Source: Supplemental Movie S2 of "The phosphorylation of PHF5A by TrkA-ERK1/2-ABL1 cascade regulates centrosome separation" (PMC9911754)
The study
The authors work with cultured human cells, including Daoy, a Shh-type medulloblastoma line. They ask what the kinases TrkA and ABL1, and phosphorylation of the spliceosome protein PHF5A at tyrosine 36, do at the centrosome and in cell behaviour.

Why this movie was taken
It is one of four movies (S1 to S4) used to compare medulloblastoma cells with or without kinase inhibitors: low-dose dasatinib (against ABL1) or taletrectinib (against TrkA). The available text does not say which condition S2 shows, so it may be an untreated control or a treated sample. The cells are most likely Daoy stably overexpressing EGFP-CETN2 (green; CETN2 is centrin-2, a centriole protein), imaged live on an UltraVIEW VoX system. There is one green panel, with no labels, clock or scale bar. The methods give one image every 10 min for 24 h for the migration assay, but a related figure legend says every 5 min, so the timing of this file is uncertain.

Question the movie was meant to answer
How do these cells move, and do they divide, over the recording, for comparison with the other conditions?

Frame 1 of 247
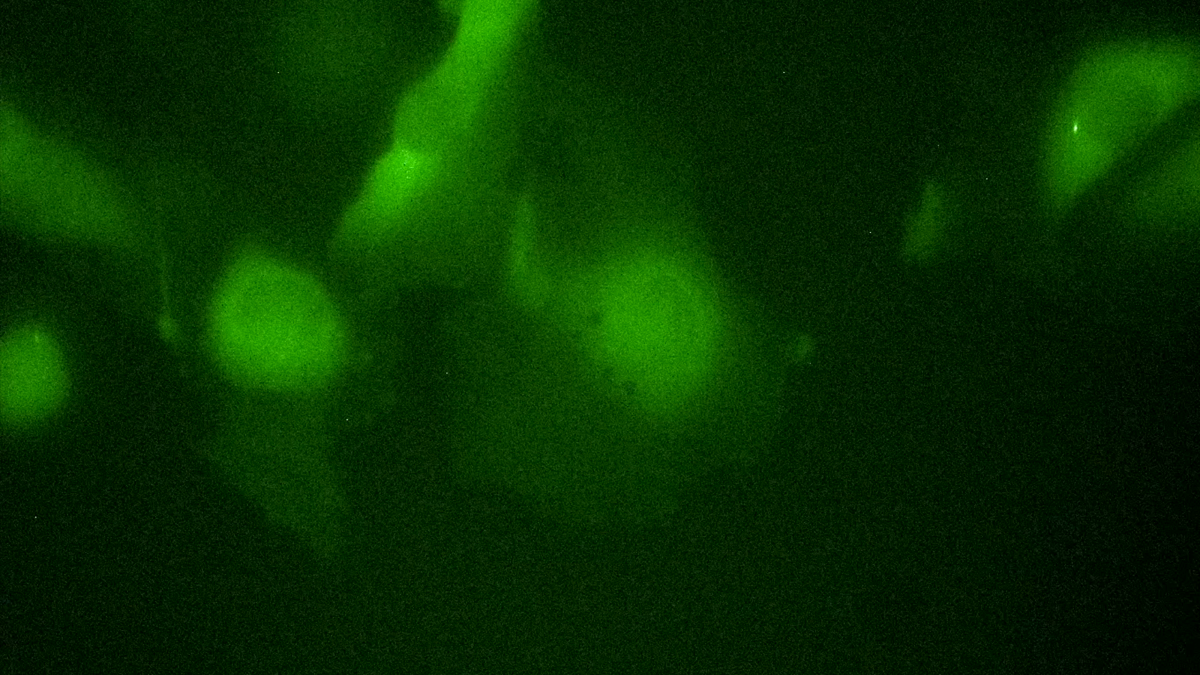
These medulloblastoma cells, probably Daoy, crawl on a flat substrate and divide there, and the centrosome contributes to both. Its two centrioles contain centrin-2 and organize microtubules that help set a migrating cell's polarity; once duplicated, the centrosomes form the poles of the mitotic spindle. The study asks whether TrkA and ABL1, and phosphorylation of PHF5A, act on this organelle, so motility and division here are to be compared with other conditions. Whether these cells are drug-treated is not stated.

Overexpressed EGFP-CETN2 exceeds what centrioles can bind. The surplus fills the cell, as centrin is known to do in cytoplasm and nucleus, and so reveals cell shape. Only the curved cell at the far right shows a sharp point, probably its centrosome, with a fainter candidate in the small cell at the left edge; elsewhere centrioles may be out of focus or hidden by the soluble pool.

The cells are sparse and varied in shape. One is elongated; the central cell is broadly spread, with a thin lamella around a thick, bright centre that is probably its nuclear region. Another has a compact, bright body above a dim, tapering sheet. Its rounding could mean mitosis, weak adhesion or simply a thick nuclear region, and no spindle poles settle the matter. A single frame cannot yet show direction of movement.

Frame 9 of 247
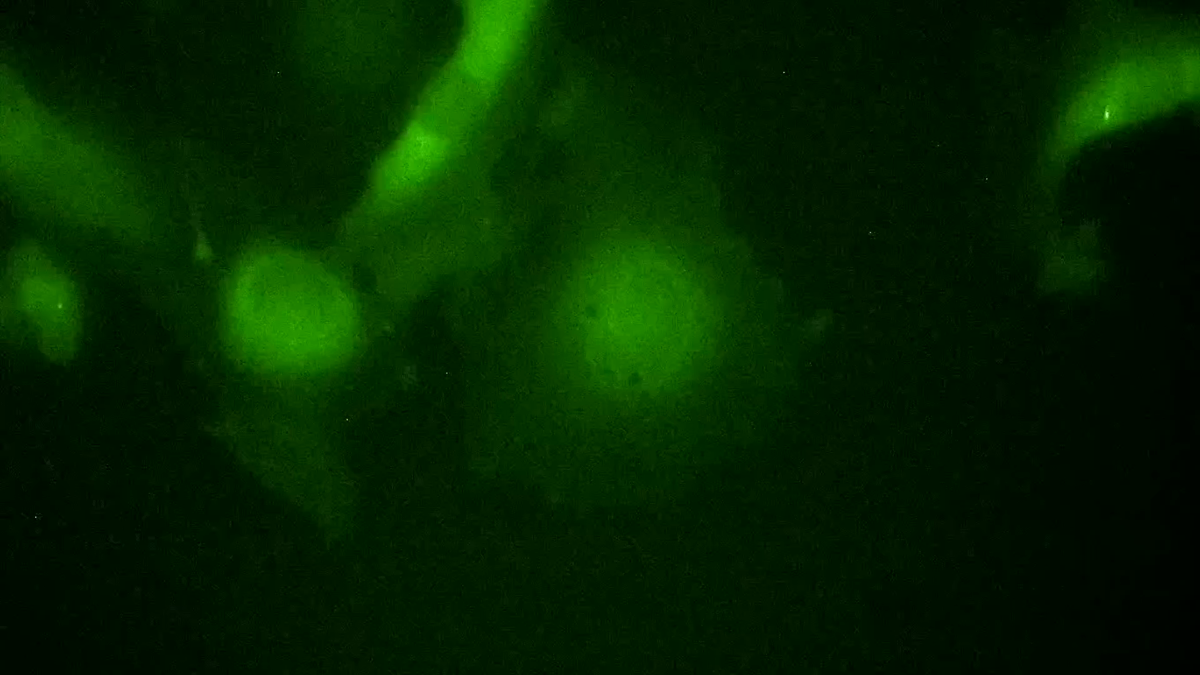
Over these eight frame steps (six real intervals, because every fifth frame in the file repeats the one before), perhaps 30–60 minutes, the cells remodel their protrusions more than they travel, and none divides. The far-right cell withdraws: its outlying patch, probably the ruffled edge of a thin lamella, pulls back early toward the body, which then narrows above a concave margin. That fits actomyosin tension between remaining adhesions. Its centrosome stays in the thick body as it shifts away from the central cell.

The elongated cell has a broad, thin lamella reaching toward the central cell. The bright strip at their border, probably a ruffle on this lamella, flattens into the sheet, whose edge then draws back; contact-induced withdrawal is possible but unproven. The small cell at the left edge moves further into view with an irregular outline and a now-distinct point, strengthening its identity as a centrosome.

The rounded cell stays in place and now shows a smooth, dimmer oval bordered by brighter cytoplasm, probably an intact nucleus. This makes mitosis less likely than a thick interphase body.

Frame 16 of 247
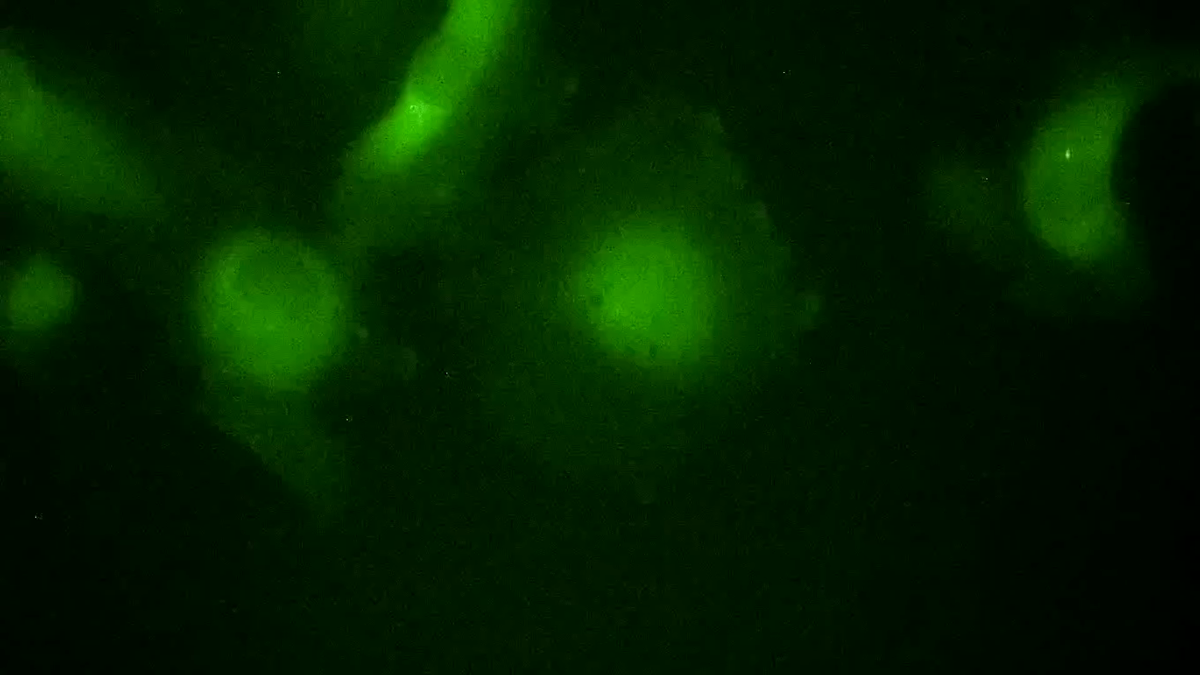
The far-right cell reverses its withdrawal and now migrates back toward the central cell: its thick body streams into the thin sheet ahead and shortens into a crescent while its rear thins, as expected when actomyosin contraction pulls a cell toward adhesions it has built in front. The patch that stayed spread beneath the body during the withdrawal probably served as that forward foothold. A second faint protrusion appears on the flank facing the central cell before most of the body arrives. The centrosome moves forward too, but less than the front of the body, so it ends up deeper inside the cell.

A thin process with a swollen tip, between the left-hand cells, recoils steadily and leaves view within about four intervals. It is probably a trailing tail that has detached and is being drawn toward a cell out of view.

The elongated cell's lamella keeps withdrawing. The small left-edge cell rounds up, its centrosome no longer visible, perhaps out of focus. The rounded cell's nuclear oval is clearer, supporting interphase, while the central cell stays spread. No cell divides.

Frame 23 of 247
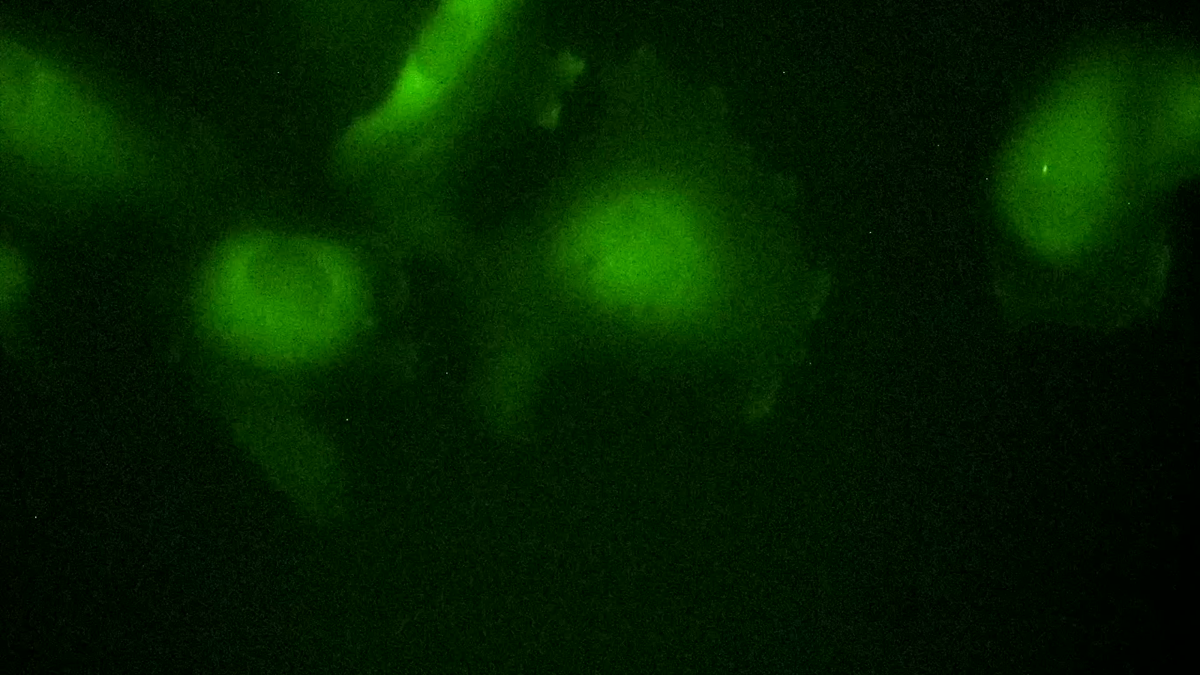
The central cell breaks its symmetry and begins to polarize. Its upper lamella advances with an irregular, ruffled margin, and the nuclear region shifts the same way. The opposite sheet stays broad at first, then collapses within about two intervals, leaving a stubby process and a small tip. This fits actin-driven protrusion at a new front and actomyosin contraction stripping weak rear adhesions, with the remnants probably still anchored. A small ruffled patch between this cell and the elongated one brightens, but its owner is unclear.

The far-right cell re-spreads: its crescent fills out to an oval and a new thin lamella with folded edges forms beneath it, while the faint flank protrusion disappears. Its centrosome remains a single point within the shifting body. Thick material entering beside it is probably a neighbour, though it could be the same cell.

The small left-edge cell briefly elongates and crawls mostly out of view. The rounded cell widens around its clear nuclear oval. No cell divides.

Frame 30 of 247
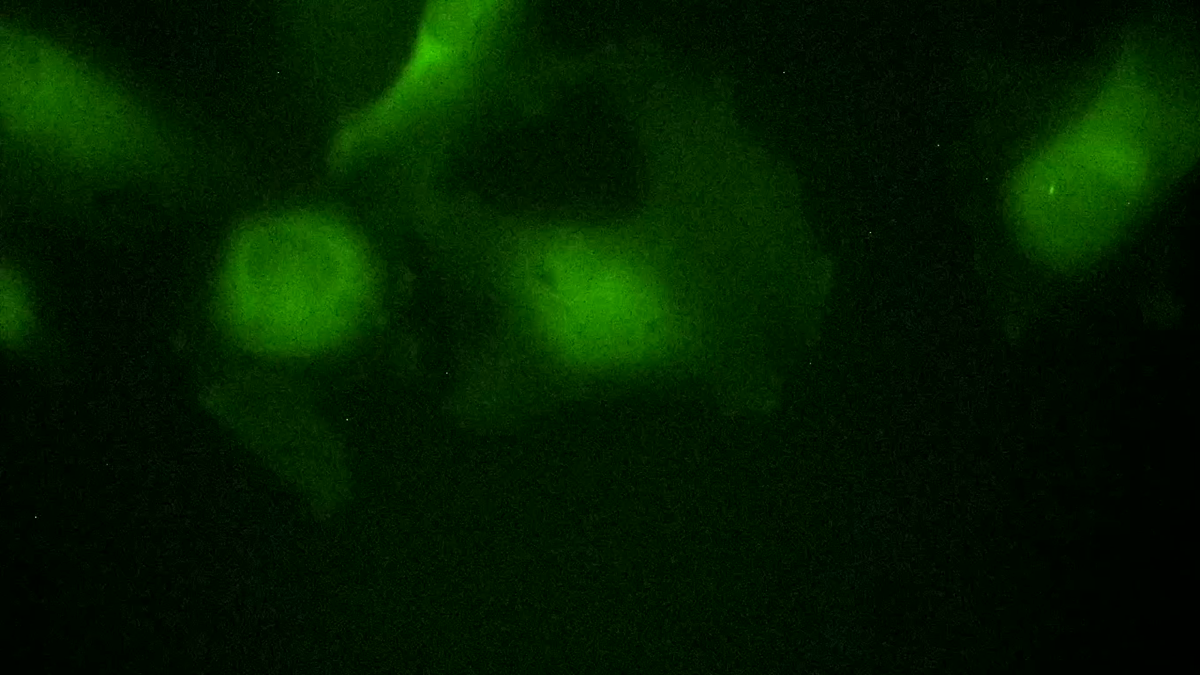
The central cell abandons the polarity it seemed to be establishing: its upward bias in my last note was short-lived. The lower side re-spreads first, within about two intervals, as the stubby process widens into a thin sheet with a concave edge, consistent with renewed actin protrusion from surviving adhesions. The thick body then flattens, and in the last two intervals it shifts down and left and becomes more compact, probably under actomyosin tension. The sheet behind it thins or retracts, enlarging a dark gap bordered by persisting lamella. Small dark spots travelling with the body are probably vacuoles that exclude soluble centrin. The ruffled patch stretches into a thin band continuous with this cell's upper lamella, suggesting it belongs to this cell, though the elongated cell is close.

The far-right cell loses most of its new lower lamella, while its centrosome stays visible within the body. Thick material now adjoins or overlaps it above, with ownership still unclear. The rounded cell becomes more circular but keeps its nuclear oval, arguing against mitosis. No cell divides.

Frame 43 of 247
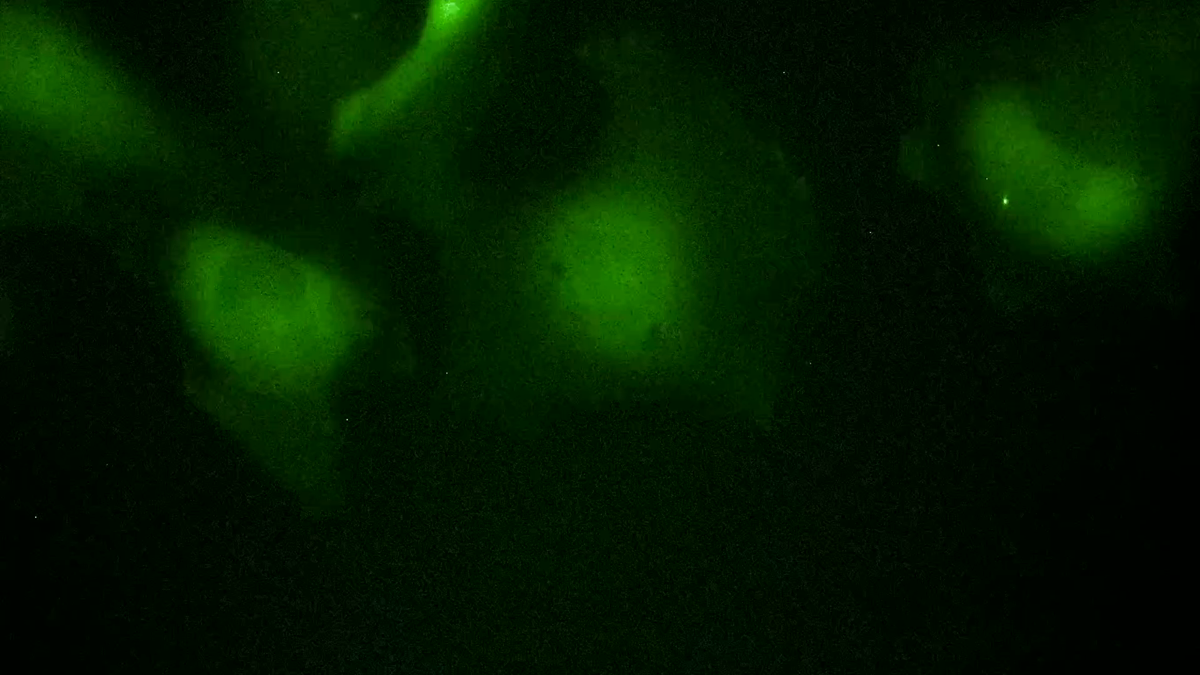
The far-right cell reorients instead of continuing its earlier course. Its thick body flattens first, then a thin lamella with an irregular edge spreads above it and toward the central cell, and the body bends into a crescent again. Its centrosome shifts in the same direction but stays near the crescent's outer margin, so its position alone doesn't predict the front. The thick material above it merges into this reshaping, so it was probably part of the same cell.

The rounded cell loses its circular outline and slides toward its thin sheet, becoming wedge-shaped as the two join up. The persisting nuclear oval fits interphase respreading onto existing adhesions, and further weakens the mitotic reading.

The central cell reverses once more. Its body rises, fastest midway, and rounds up, taking its vacuole-like spots along. The lower sheet fills out to a long concave edge, probably under tension between anchored corners, while the gap above shrinks. The small left-edge cell briefly returns, rounded, then leaves. No cell divides.

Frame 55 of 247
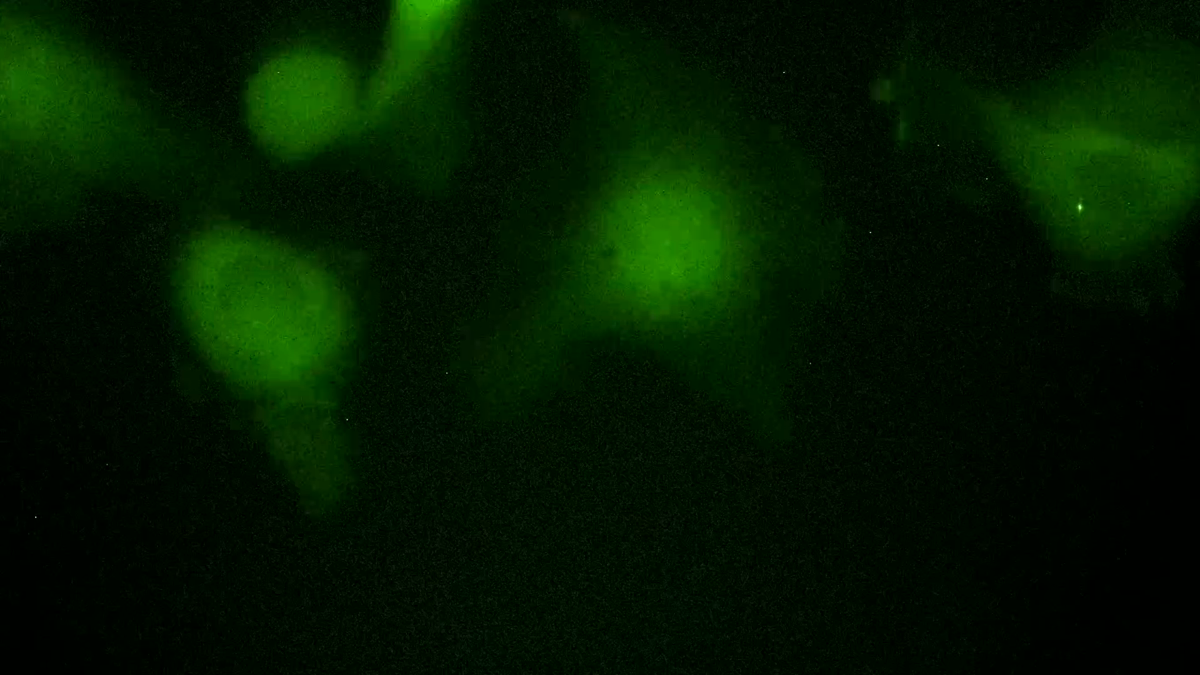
A dim, flat cell between the upper-left and elongated cells rounds up abruptly. Its sheet first extends into a taper, then within about two intervals becomes a compact, brighter sphere, as thickening concentrates soluble EGFP-CETN2 in the light path. It stays round to the end, with no nuclear oval visible. It is the best candidate so far for mitotic rounding, but no separated poles are seen, and loss of adhesion is equally possible.

The far-right cell reverses again, moving away from the central cell. Its crescent stretches and spreads, revealing a probable nuclear oval with the single centrosome beside or over it. A tapering tail ends in small bright remnants, probably old adhesion sites still holding, while small ruffles form below.

The central cell's body drifts up and away from the rounded cell as its lower margin arches between two anchored arms, fitting actomyosin tension. The rounded cell becomes oval again and its sheet narrows to a stub, so its respreading was brief. No cell divides.

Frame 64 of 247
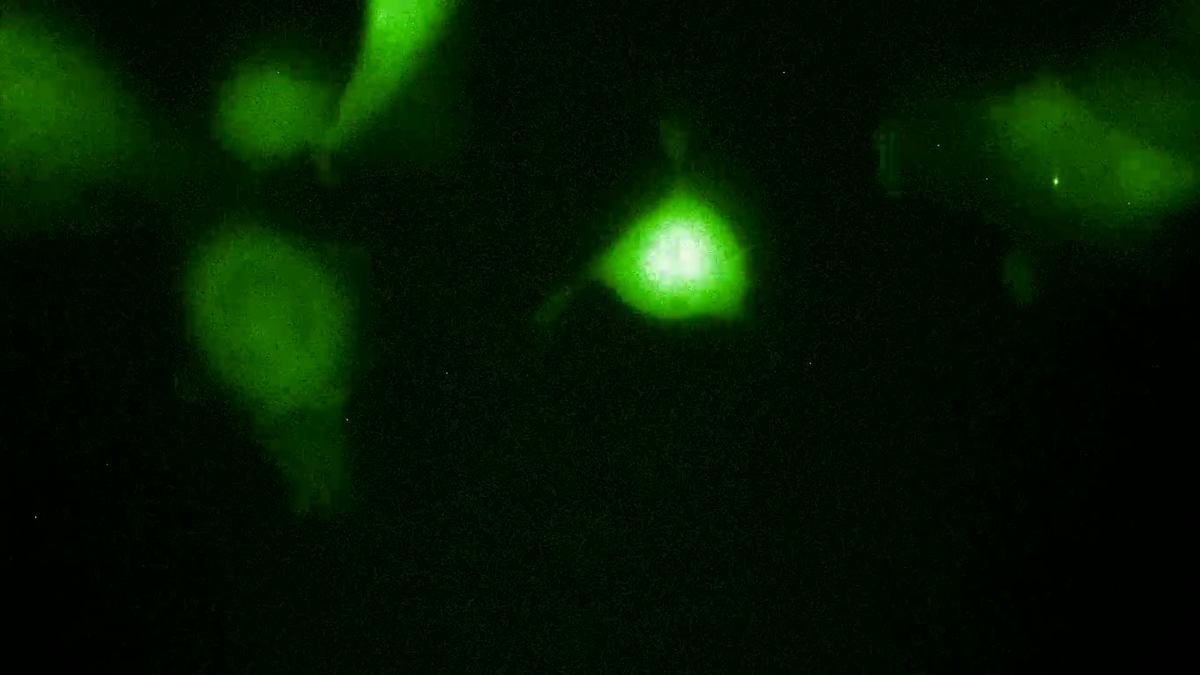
The central cell abruptly gives up its spread shape and rounds up. Its outer sheet narrows slightly at first, collapses within about one interval, compacts further over the next two, then holds. Strong cortical actomyosin contraction with loss of adhesion would do this, and thickening concentrates soluble EGFP-CETN2 until the core begins to saturate. Two thin processes, one with a swollen tip, probably mark adhesions still holding, like the retraction fibres of mitotic cells. This is now the best candidate for mitotic rounding, but the bright core would hide spindle poles, and contractile detachment or early death remains possible.

The earlier round cell stays compact and no dimmer than before; only its outline softens toward the end. It neither brightens like the central cell nor divides, which weakens my mitotic suggestion for it. The elongated cell beside it tapers to a small foot.

The far-right cell turns back toward the central cell. Its tail widens into a thin, ruffle-edged lamella, its body and single centrosome shift the same way, and its lower ruffles shrink to a remnant. The lower-left oval cell keeps its nucleus. No cell divides.

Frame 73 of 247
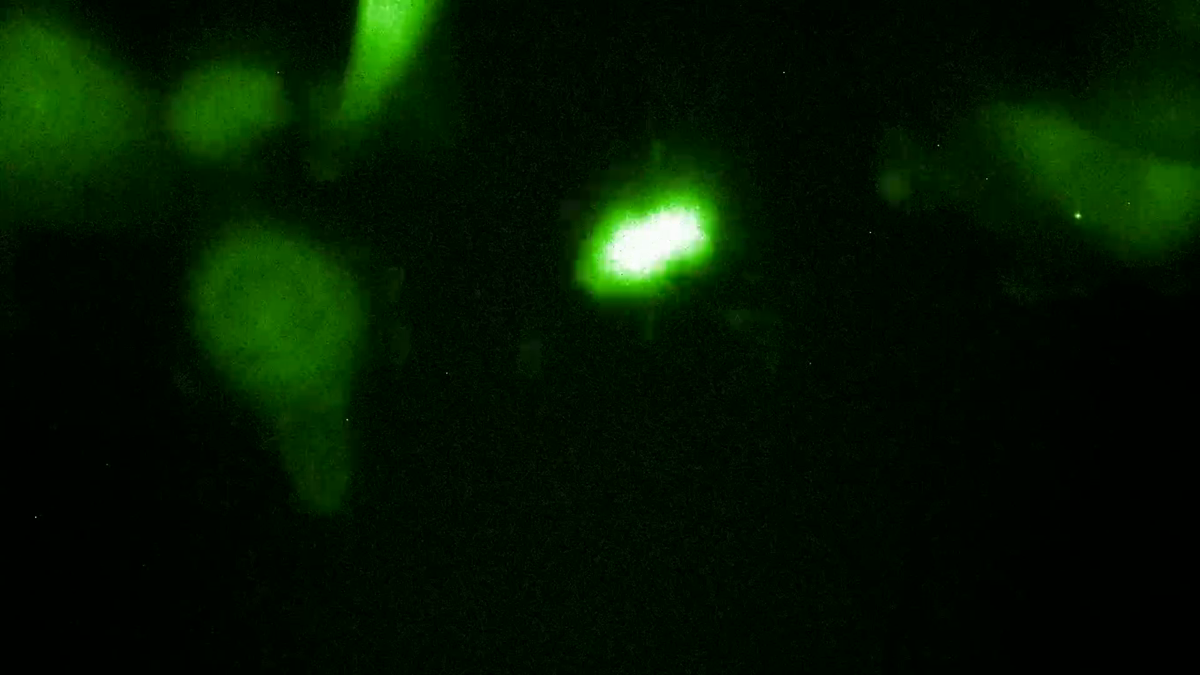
The central cell now appears to be dividing, making mitosis much more likely than simple detachment or early death. It first draws in its two processes and tightens into a near-perfect sphere over about five to seven intervals, as a contractile cortex and osmotic pressure do in mitotic cells. Then, within one real interval, it elongates and pinches at the middle, more deeply on one flank. This fits anaphase elongation followed by an actomyosin furrow, normally positioned by the spindle. About eleven intervals separate this from the collapse into a round cell. Saturated EGFP-CETN2 hides any poles or chromosome gap, and two separate daughters are not yet visible. Faint patches around the old footprint are probably remnants of retraction fibres.

The far-right cell gives up its renewed advance: its lamella shrinks to a thin sheet ending in a small knob, which brightens and then fades as it contracts, and its single centrosome shifts back with the body. The earlier round cell slides away from the elongated cell, still undivided. The lower-left cell keeps its interphase nucleus while its stub narrows.

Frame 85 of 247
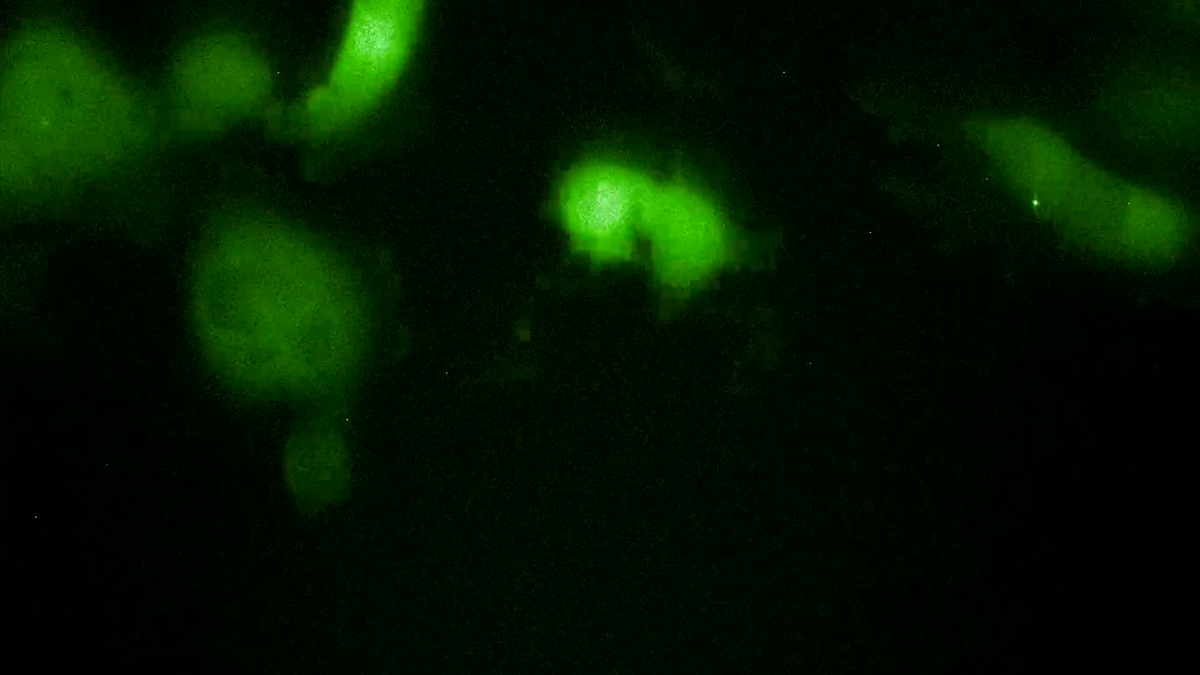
The central cell's furrow deepens and it becomes two bodies, confirming mitosis and ruling out the early death I considered. Within one further frame a cleft separates the two, each dimmer than the parent as the cytoplasm is shared and flattens. The cleft stays only partly dark, so full separation can't be claimed. Both immediately send processes outward, away from the cleft, probably respreading along retraction fibres and adhesions left by the parent.

This spreading soon reverses: the daughters shorten, round up and press together. The left one draws in a long arm, which thins and leaves only faint remnants. By the end the two meet along their upper side above a notch, which could be contact, overlap or a persisting intercellular bridge; partial furrow regression can't be excluded. No midbody or centrioles are resolved.

The far-right cell's lamella fades and its body narrows into a bar, while its single centrosome shifts toward the daughters along the body's margin. The lower-left cell's stub is now joined only by a dim neck, and the elongated cell's foot thickens toward the earlier round cell.

